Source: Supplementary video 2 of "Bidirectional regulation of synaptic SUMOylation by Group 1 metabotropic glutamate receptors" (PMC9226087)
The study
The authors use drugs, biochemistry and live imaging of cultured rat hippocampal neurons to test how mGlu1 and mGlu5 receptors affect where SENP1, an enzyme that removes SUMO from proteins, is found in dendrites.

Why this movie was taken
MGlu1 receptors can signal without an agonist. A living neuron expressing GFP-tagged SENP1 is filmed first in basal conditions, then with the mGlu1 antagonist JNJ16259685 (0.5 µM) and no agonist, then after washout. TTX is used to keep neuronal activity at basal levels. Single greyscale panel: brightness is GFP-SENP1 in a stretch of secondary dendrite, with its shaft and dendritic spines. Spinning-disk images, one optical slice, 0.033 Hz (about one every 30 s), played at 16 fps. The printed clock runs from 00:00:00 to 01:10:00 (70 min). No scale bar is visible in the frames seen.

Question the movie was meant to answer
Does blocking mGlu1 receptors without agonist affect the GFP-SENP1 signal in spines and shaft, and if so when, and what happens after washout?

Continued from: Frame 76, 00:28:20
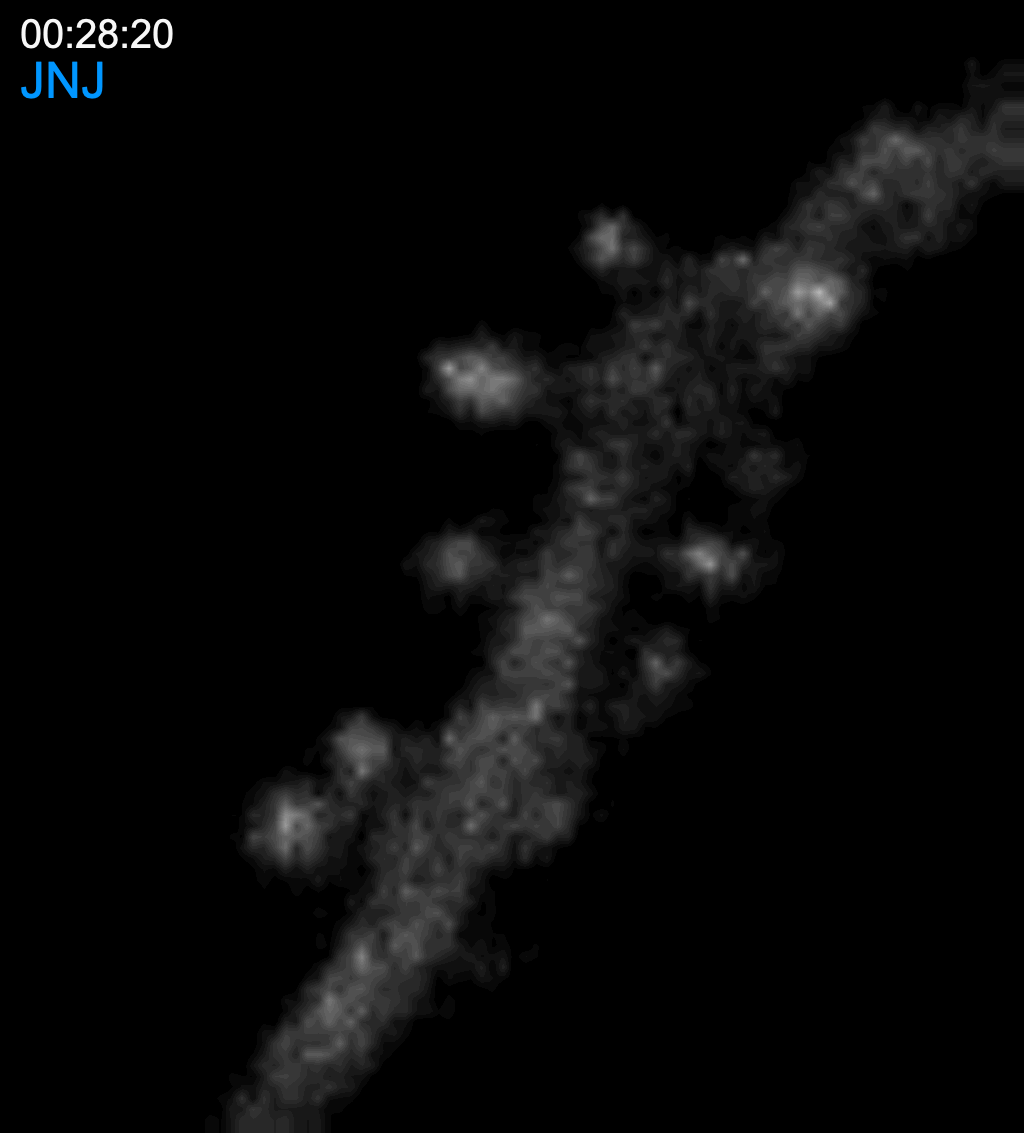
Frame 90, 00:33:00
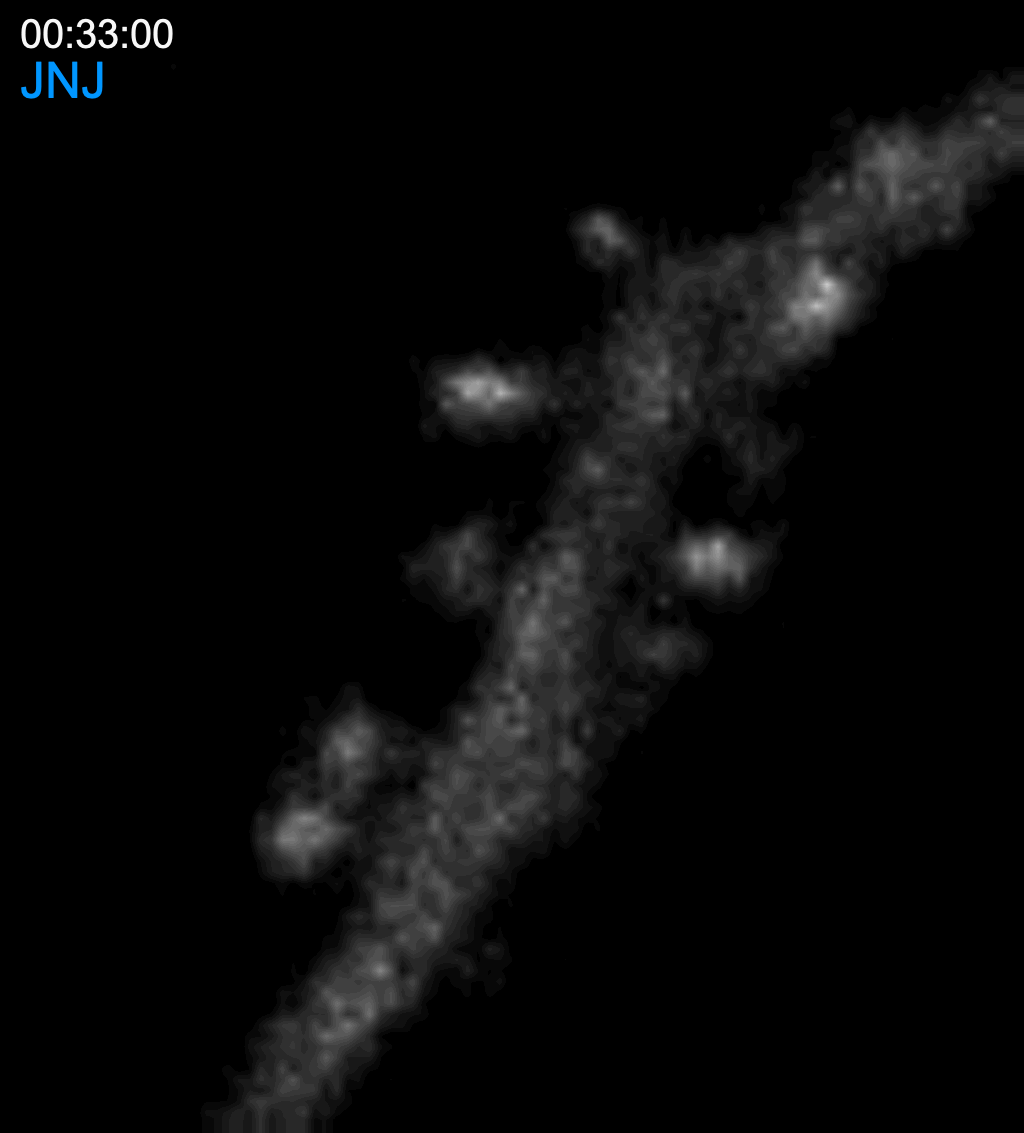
After 23 min of mGlu1 blockade, the SENP1 gain grows in the brighter spines while their neighbours do not share it. The upper mid-right head fills out by about 00:29:00 and now holds about 2.4 times its basal signal. The large left-flank head stays at about 1.6 times as it flattens around a strong core, and the lower head of the lower-left pair at about 1.3 times. In contrast, the lower mid-right head stays near or slightly below basal as it widens, the small spine at the top of the bend shrinks, and the mid-left head looks diffuse at times but keeps its basal signal on average.

Most of the shaft shows no matching loss, so the brighter heads are not gaining at its visible expense. Just below the bend the shaft brightens at 00:33:00, at a single time point, which more likely reflects focus than a new supply of enzyme.

Local head volume or SENP1 retention probably decides which spines gain. Without a separate volume marker these cannot be told apart, and a drug effect confined to some spines remains possible.

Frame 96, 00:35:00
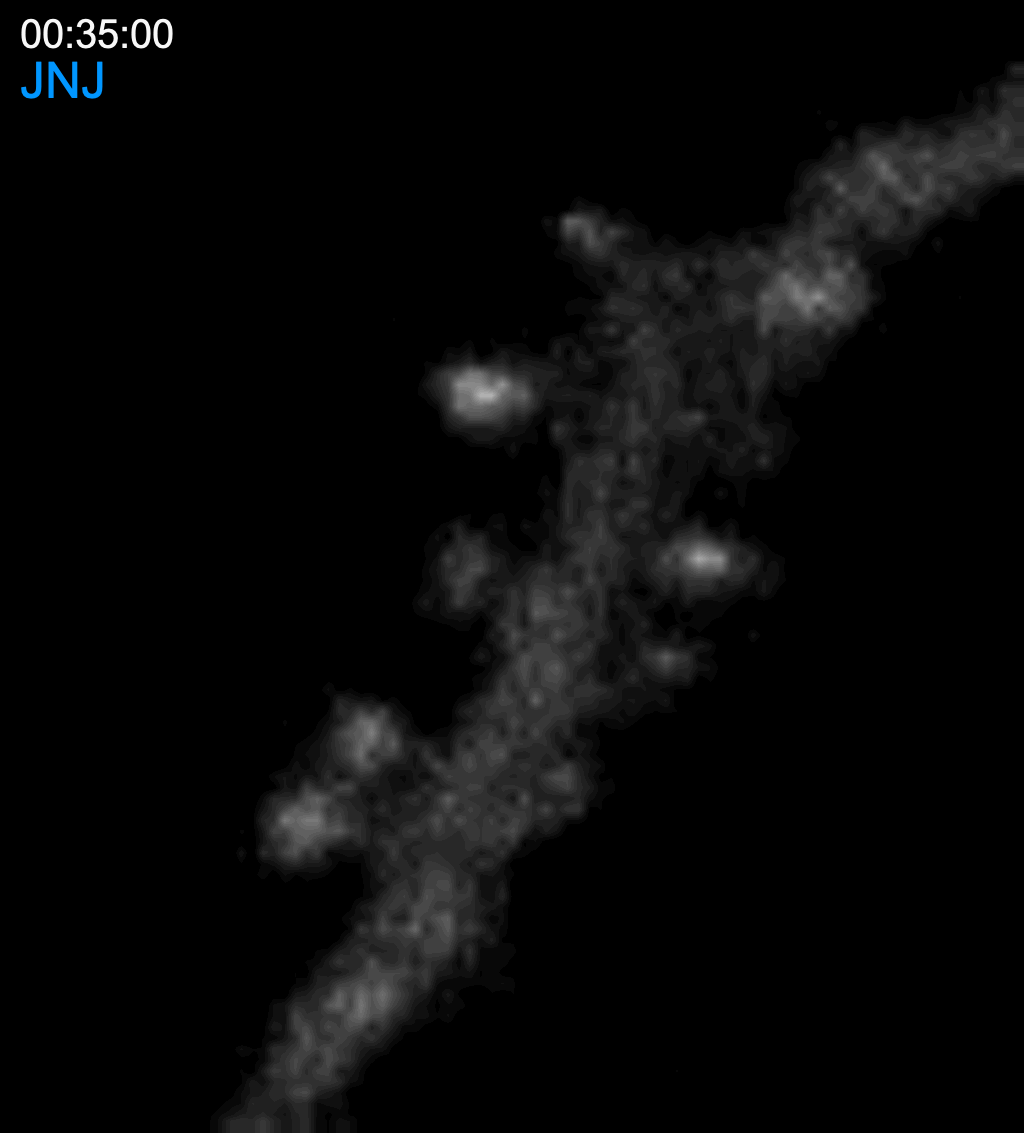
After 25 min of mGlu1 blockade, the spines still hold the SENP1 they have gained, with small local changes. The large left-flank head stays at about one and a half times its basal signal, the upper mid-right head at about two and a half times, and the lower head of the lower-left pair rises to about 1.4 times, although it ends more diffuse. Its upper partner fills out into a rounder head but stays near basal. The mid-left spine gathers into a compact head with roughly its basal signal, so it has neither gained nor lost enzyme clearly.

The shaft just below the bend, which was briefly brighter at the start, falls back by 00:35:00 to about its earlier level. That return, and the broadening and dimming of the swelling at the bend at the last time point, fit a small tilt or focus change better than SENP1 leaving the shaft for spines. The gain in heads on both flanks is harder to explain that way, because it has built over many minutes while the shaft as a whole has stayed steady.

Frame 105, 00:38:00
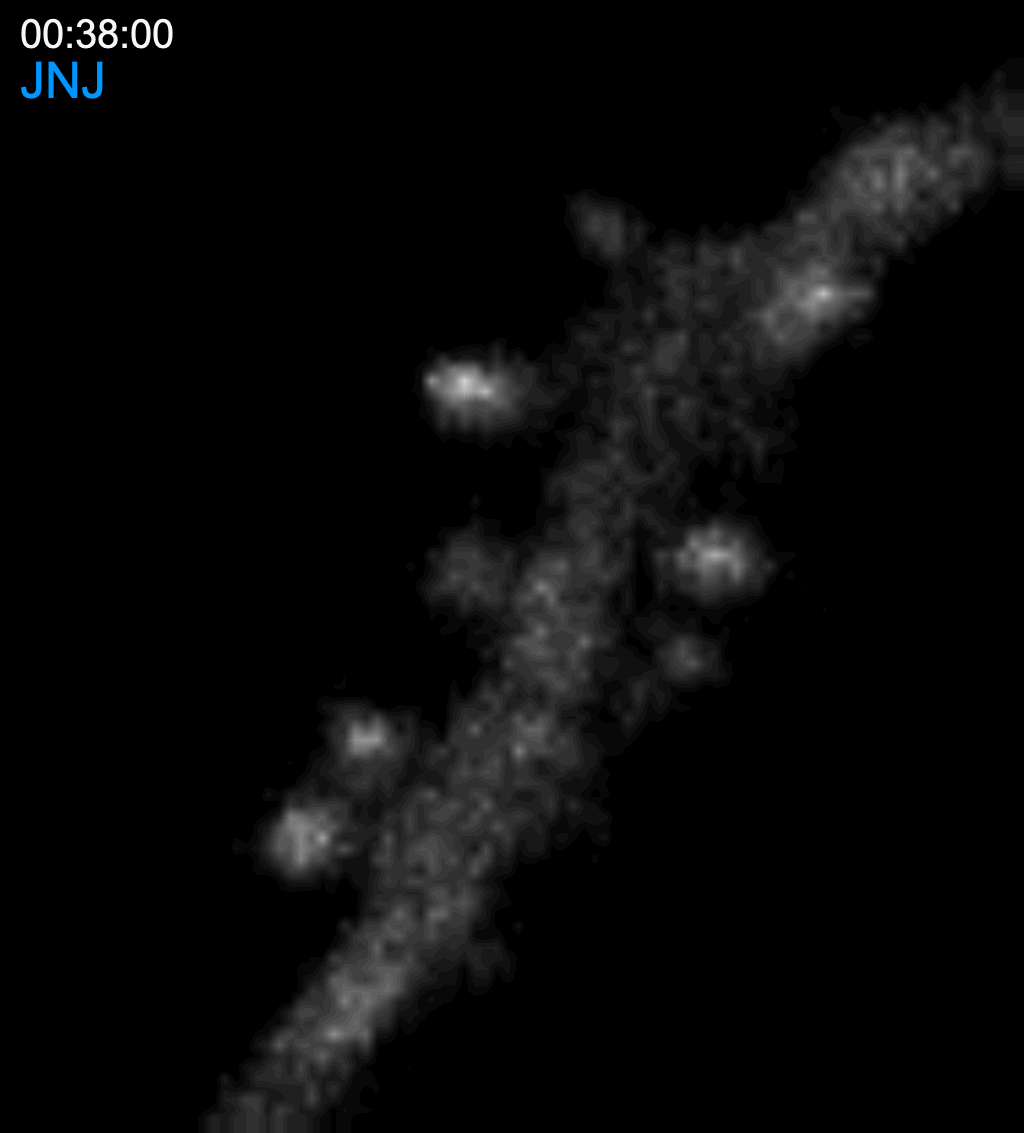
After 28 min of mGlu1 blockade, the SENP1 gain in spines has widened and is now clear relative to the shaft. The upper mid-right head holds about three times its basal signal, the large left-flank head about 1.6 times, and the lower head of the lower-left pair about one and a half times. Its upper partner and the mid-left head also rise modestly, by about a tenth to a quarter. Averaged over the seven clearest heads, the spine signal is now about 1.3 times the shaft signal, where it was just below equal in basal conditions.

The shaft itself has not dropped: just below the bend it stays at about its basal level, and farther down it keeps its signal, which argues against SENP1 simply draining from shaft into spines. The swelling at the bend regains its core within 20 s. The small spine at the top of the bend and the lower mid-right head do not share the gain.

More SENP1 may be retained in most spines without tonic mGlu1 signalling, but growing heads, or heads coming into the optical slice, would raise their signal too.

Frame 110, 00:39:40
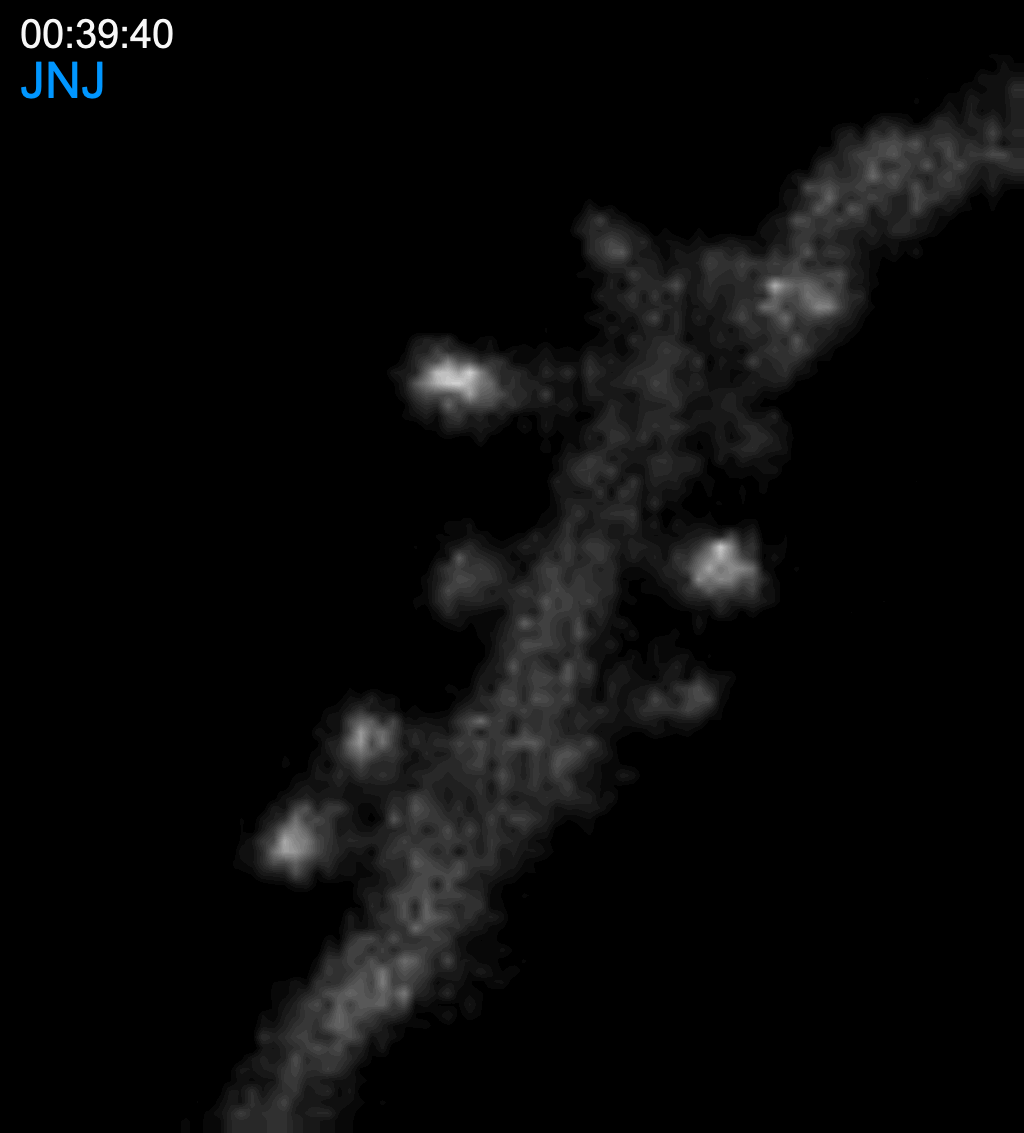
After 29 min 40 s of mGlu1 blockade, the left-flank spines gain further SENP1 signal while the shaft stays near basal. The large left-flank head steps up to about 1.8 times its basal signal, and the lower-left pair stands at about one and a half times in its lower head and 1.3 times in its upper. The shaft just below the bend is no fainter than at the start, so these heads are not brightening because that stretch has emptied.

On the right flank the interval is mostly reshaping. From about 00:38:40 the compact head of the lower mid-right spine stretches and swings down the shaft, away from its upper neighbour, while staying dim. Actin remodelling probably drives this, and it spreads the existing SENP1 without clearly adding any. The upper neighbour flattens and softens around 00:39:00, then gathers into a compact, brighter head at the last time point, still near three times basal. The mid-left spine is modestly above its basal signal after briefly compacting.

The rise in spine signal relative to shaft is now sustained, but its cause, drug or slow change in the heads, is not resolved.

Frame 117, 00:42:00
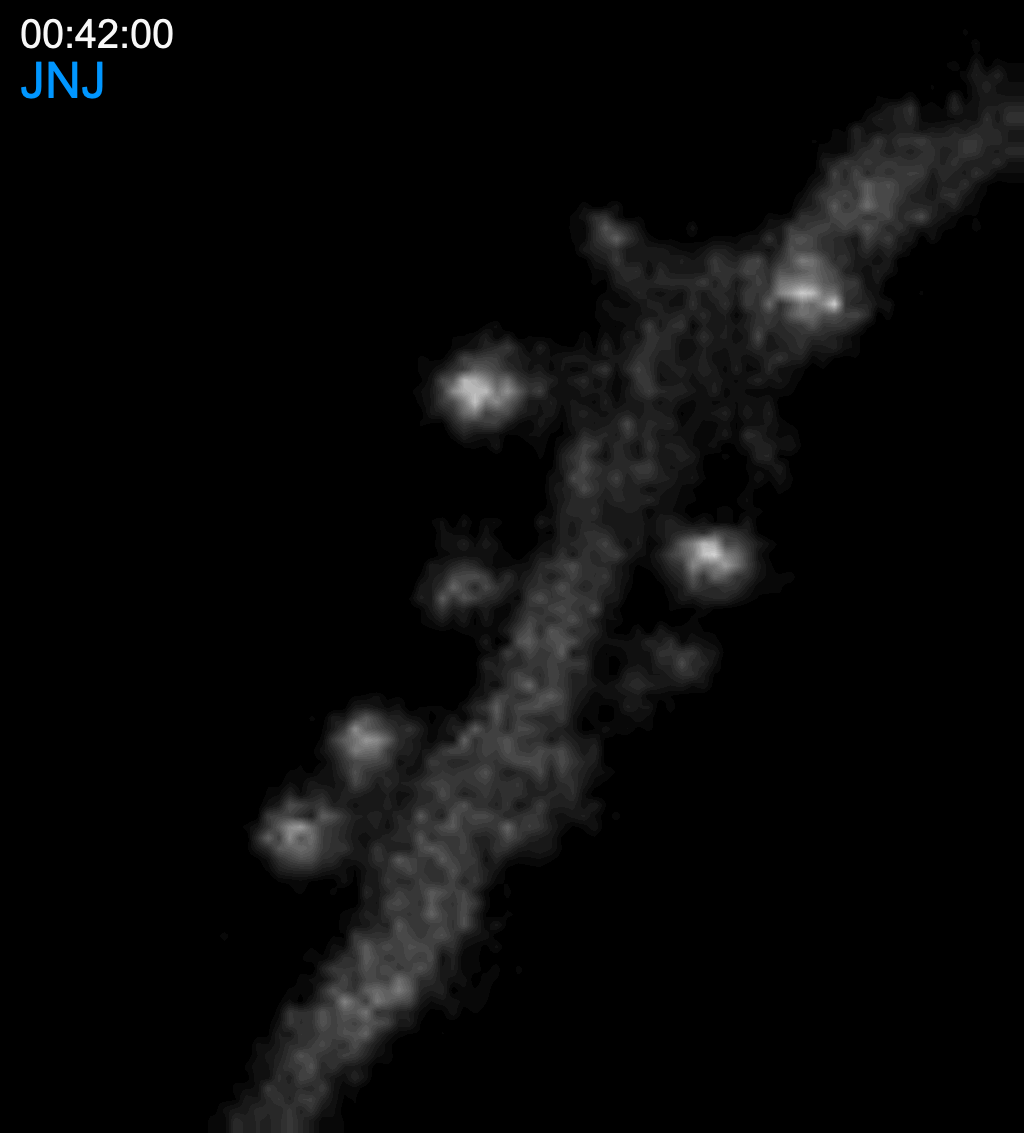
After 32 min of mGlu1 blockade, the spines keep the SENP1 signal they have gained: averaged over the clearest heads, it is about 1.3 times the shaft signal, against near equality in basal conditions. The upper mid-right head has kept its compact, bright signal for over two minutes and averages more than three times basal, so its latest brightening was more than a single-time-point flicker, though compaction contributes to its sharp core.

The large left-flank head stays elongated until about 00:40:40, dips briefly at 00:40:20, then rounds up and sits closer to the shaft with its strong signal restored. The lower-left pair does not move with it, so this is local, probably actin pulling the head in. The lower mid-right head swings partly back toward its upper neighbour and remains dim, so that stretching was reversible. The lower-left heads end slightly softer but still above basal, and the mid-left spine stays modest.

The shaft below the bend stays near its basal level. Spine gain without an equal shaft loss could mean stronger retention drawing on a large shaft pool, or larger heads in the optical slice.

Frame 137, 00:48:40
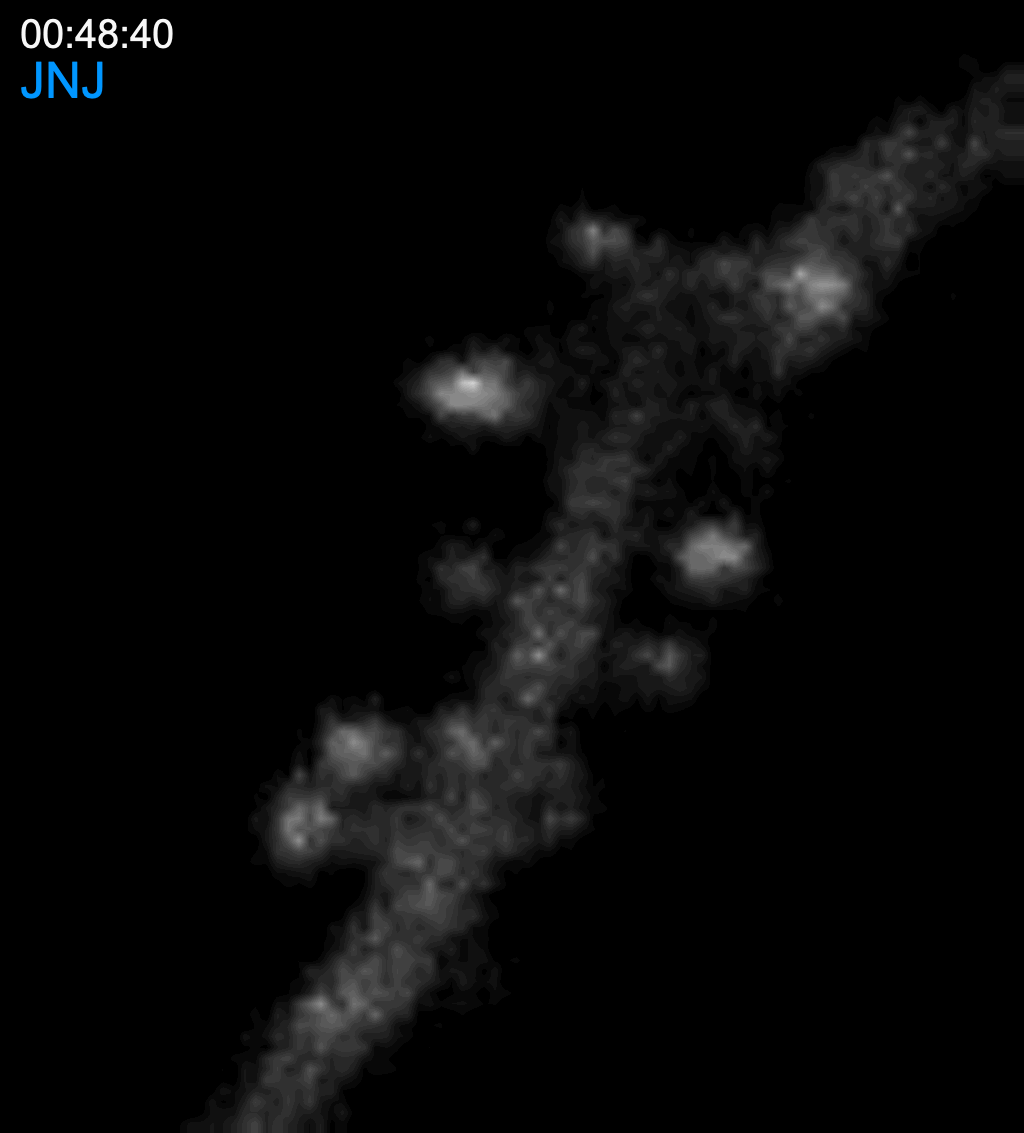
After 38 min 40 s of mGlu1 blockade, the SENP1 gain in spines has levelled off, so entry and exit are probably balanced at the new level. The large left-flank head spreads, elongates and compacts in turn around about 1.8 times its basal signal. The upper mid-right head holds a little over three times basal, even though it flattens by 00:47:40. The lower-left pair stays above basal, moving closer together around 00:45:20 and then separating, while the mid-left spine slips back to near its basal signal.

The shaft now begins to weaken in places: just below the bend from about 00:43:00, to slightly under its basal level, and more clearly along the stretch beyond the bend. The lower shaft does not follow, which argues against uniform bleaching or a general drain of enzyme into spines; local movement out of the optical slice is more likely. A small bright patch appears in the shaft beside the lower-left pair at 00:48:40; one time point cannot separate local SENP1 enrichment from a structure entering the slice.

The spine gain itself is large, but whether losing tonic mGlu1 signalling caused it cannot be read from one dendrite.

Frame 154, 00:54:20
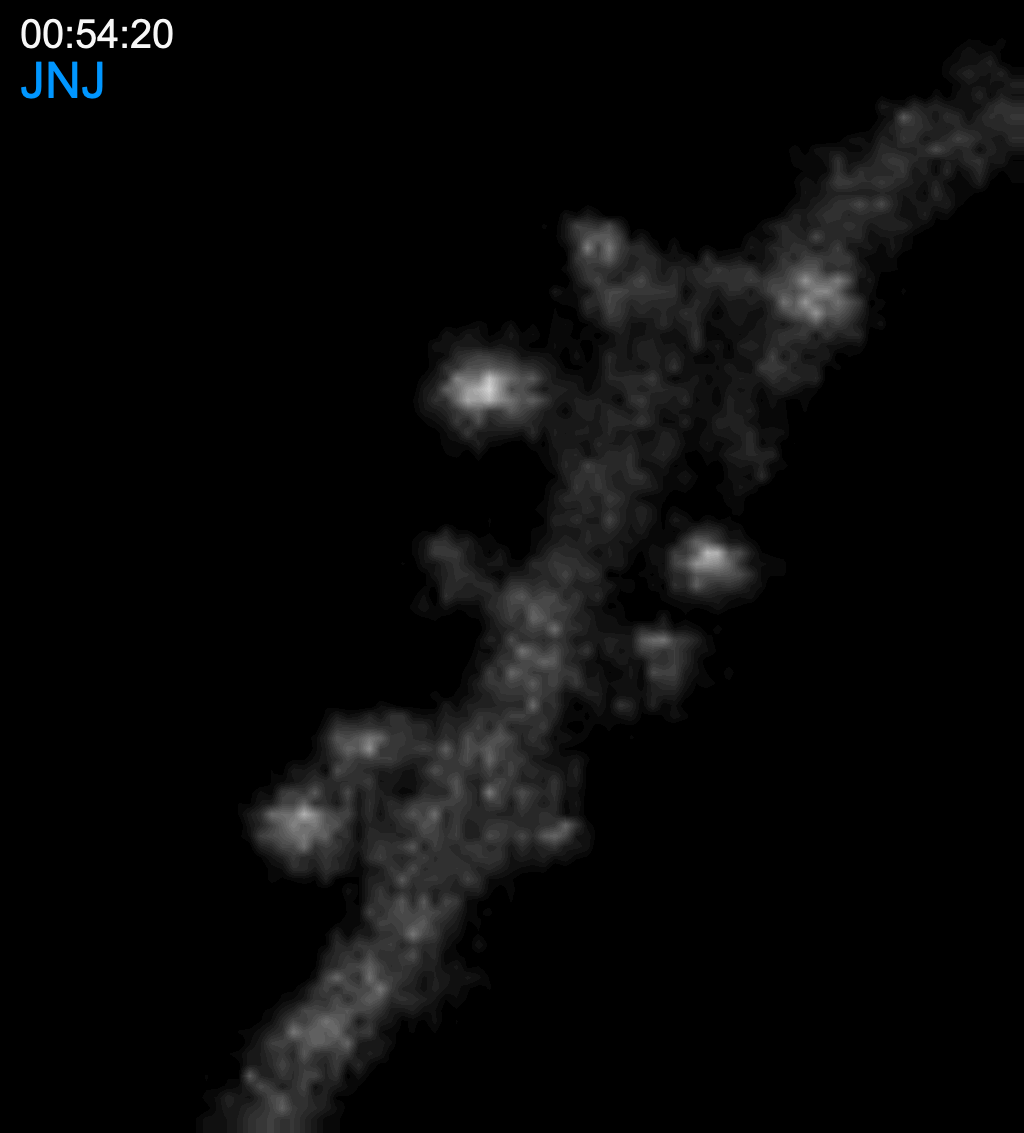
After 44 min 20 s of mGlu1 blockade, most of the SENP1 gain in spines persists, but the two strongest heads part. The upper mid-right head compacts and brightens through 00:50:40, softens by 00:52:20 and regains its core, yet its total signal ends about a fifth below its peak, still well over twice basal. The large left-flank head is weakest around 00:51:20, then recovers and ends as bright as at any time so far. Opposite changes in two heads fit local reshaping or retention better than a change in shaft supply.

From about 00:50:40 the small spine at the bend is joined to the shaft by a visible stalk and its head brightens, and the dim mid-left spine also shows a link for a time. Their necks probably tilted into the optical slice, rather than filling with enzyme. The shaft beyond the bend stays clearly below basal, consistent with a slow change of focus there.

The bright shaft patch beside the lower-left pair is gone by 00:49:40, so it was not lasting enrichment. In that pair, the upper head ends flatter and the lower fuller. Both remain at or above basal signal.

